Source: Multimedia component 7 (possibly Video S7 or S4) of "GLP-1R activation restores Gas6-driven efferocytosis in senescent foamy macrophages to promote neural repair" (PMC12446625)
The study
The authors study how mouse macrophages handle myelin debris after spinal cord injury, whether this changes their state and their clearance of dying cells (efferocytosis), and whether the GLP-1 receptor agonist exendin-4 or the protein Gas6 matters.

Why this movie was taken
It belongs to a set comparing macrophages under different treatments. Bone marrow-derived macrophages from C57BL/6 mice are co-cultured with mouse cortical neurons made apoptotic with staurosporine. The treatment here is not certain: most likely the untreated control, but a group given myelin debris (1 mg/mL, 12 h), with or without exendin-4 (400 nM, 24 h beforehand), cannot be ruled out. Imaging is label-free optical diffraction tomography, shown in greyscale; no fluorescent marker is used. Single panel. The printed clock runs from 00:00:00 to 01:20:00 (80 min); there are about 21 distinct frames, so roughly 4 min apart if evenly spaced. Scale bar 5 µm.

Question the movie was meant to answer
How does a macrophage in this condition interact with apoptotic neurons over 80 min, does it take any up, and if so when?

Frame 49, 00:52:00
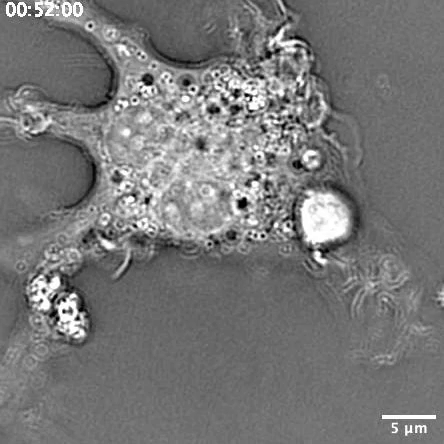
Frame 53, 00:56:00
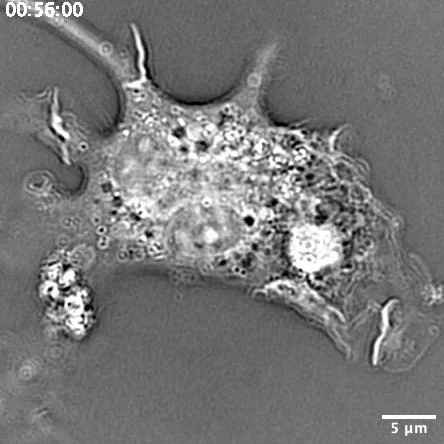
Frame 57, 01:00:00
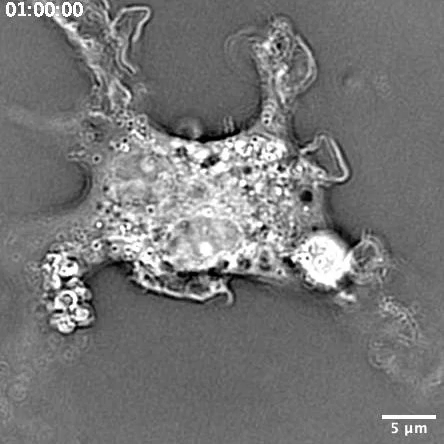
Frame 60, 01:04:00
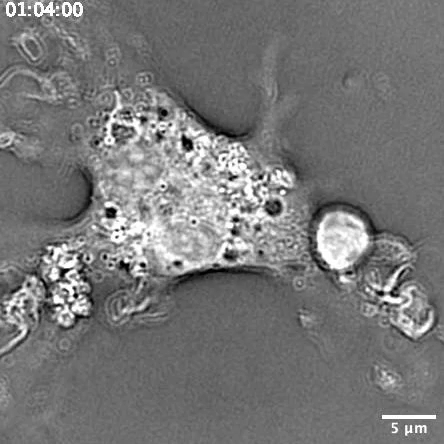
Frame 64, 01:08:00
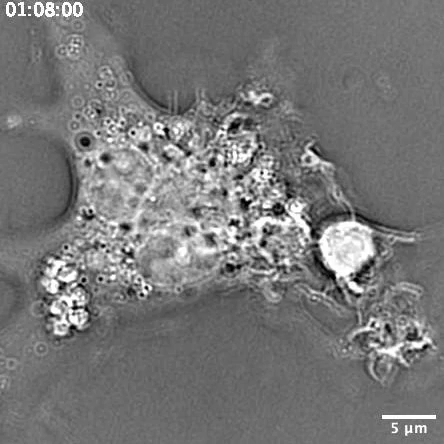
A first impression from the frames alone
A near-complete embrace of the corpse is undone within about 8 minutes. Seen: cytoplasm bordered the corpse on all sides at 56 min, with small rings over its face. By 60 min its outer face was bare, and at 64 min it was a smooth, dark-rimmed sphere at the tip of tapering cytoplasm. The nuclei retreated while the corpse stayed out at the margin. Known: phagocytic cups can stall or reopen before sealing, so capture and closure are separable. Inference: this may be a reversible cup or transient overspreading, with closure losing to a change in migration direction. It matters because a single snapshot at 56 min would be scored as uptake, which bears directly on efferocytosis counts. The cell may instead have passed over or under an unsealed corpse, or a thin phagosome membrane may have remained.

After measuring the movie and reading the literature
Macrophage briefly surrounds a corpse, then uncovers it
In one cell, a macrophage's grainy cytoplasm surrounds a dying-neuron remnant in a single image of a label-free movie, leaves its outer side bare over the next 4 to 8 minutes, and later covers most of it again, so that one snapshot could be scored as uptake too early.

A macrophage that reaches a dying cell must hold it, wrap it and seal the wrap. Whether the wrap here was ever sealed cannot be tested: the movie shows one plane, without a membrane marker. What follows is one event in one cell.

The movie contains 21 distinct images at 4 min intervals. At 52 min the corpse, about 4.7 µm wide, sits at the cell's edge with its outer side open. At 56 min granular cytoplasm lies on all sides. At 60 and 64 min the outer side is bare again. The occupied share of the surroundings runs 0.58, 1.00, 0.64, 0.58, and the value at 56 min stands apart under 300 random settings. The observation is confirmed, though the embrace rests on one image.

Its meaning is less certain. The dark rim seen before contact returns at 64 min, which favours an unsealed advance that drew back; I put this at 55%. Against it, rings over the corpse face would also fit cytoplasm lying above or below it, and lamella and ruffles beyond the corpse in most images from 44 to 72 min leave room for a thin membrane that never left. The suggested cause, a change in migration direction, is not supported: the face was bare at 60 min, before the nucleus moved back. The corpse was not released, and from 68 min cytoplasm covered most of its border again, though about 50° stayed open at the end. Mechanism is untested.

None of five other movies shows a clear repeat, by eye. Three are uptakes by the paper's panels, but their corpses are soft-edged and a reversal could be missed. One printed row, MD+Ex-4 LV-NC in Fig. 4H, shows its target overlapping the cell at 20 min and apart at 40 min; that movie was not opened.

The paper uses this movie as the MD+PFT-β row of Fig. 2C, so the supposed control label was wrong. The figure prints 20 min steps, omitting both the embrace and the barest state; the text reports restored efferocytosis and I found no mention of the reversal.

Reversible cups are known: microglia abort about 40% of cups around apoptotic neurons, and macrophage ruffles retract and reappear around nearly enclosed red cells. Unclosed late cups are a recognised scoring trap. This is one more case of a known kind. The tomogram's z-slices at 52-64 min (3D reconstruction stated) would decide it; a sealed membrane throughout would refute my reading.

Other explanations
1. Overspreading at another height, no cup (about 25%). For: rings over the corpse face at 56 and 60 min. Against: cytoplasm also borders the corpse on all sides in the displayed plane. Not excluded.
2. A thin lamella or sealed membrane stayed throughout and only the organelle-rich cytoplasm ebbed (about 15%). For: lamella and ruffles reach beyond the corpse in most images from 44 to 72 min. Against: wide dark rim and smooth outer face at 64 min, as before contact. Not excluded.
3. Focus or plane shift (under 5%). Against: the change is one-sided, and nuclei and granules stay recognisable before and after.
4. Measurement choice, copies or clipping: rejected; the peak at 56 min survives 300 random settings, and clipping affects the corpse face rather than its surroundings.

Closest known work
Nearest: PMC9674339 (opened): in zebrafish, about 40% of microglial cups around apoptotic neurons are aborted, including cups that fail to close or are released again; it cites Mazaheri et al. 2014 (not opened) for earlier reports. Same: reversible capture of apoptotic neurons. Differs: in vivo microglia, membrane marker, 30 s imaging.
PMC7948798 (opened): mouse peritoneal macrophages; ruffles retract and reappear even when particles are almost completely enclosed. Same: near-complete embrace, withdrawal, renewed advance. Differs: opsonised red cells.
PMC8585483 (opened): RAW macrophages and soft IgG beads; about 24% popping and about 14% partial eating; warns that late unclosed cups may be taken for internalised particles in 2D. Differs: dumbbell squeezing, not seen here.
Left as new: only one label-free instance with a cultured bone marrow-derived macrophage and a neuronal corpse.

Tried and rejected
Automatic brightness tracking drifted onto the cell; hand-seeded circle fits used instead. Face texture as proof of overlying cytoplasm: rejected because of clipping and the high pre-contact value. Release and popping: rejected, the corpse stays attached and roughly spherical. Migration reversal as the cause: not supported. Fall in corpse brightness (mean 234 at 56, 184 at 76 min): not read as digestion, since display scaling may change it. Repeat in mmc8 and mmc10: looked for image by image, none seen. Searches for this exact case: none found.

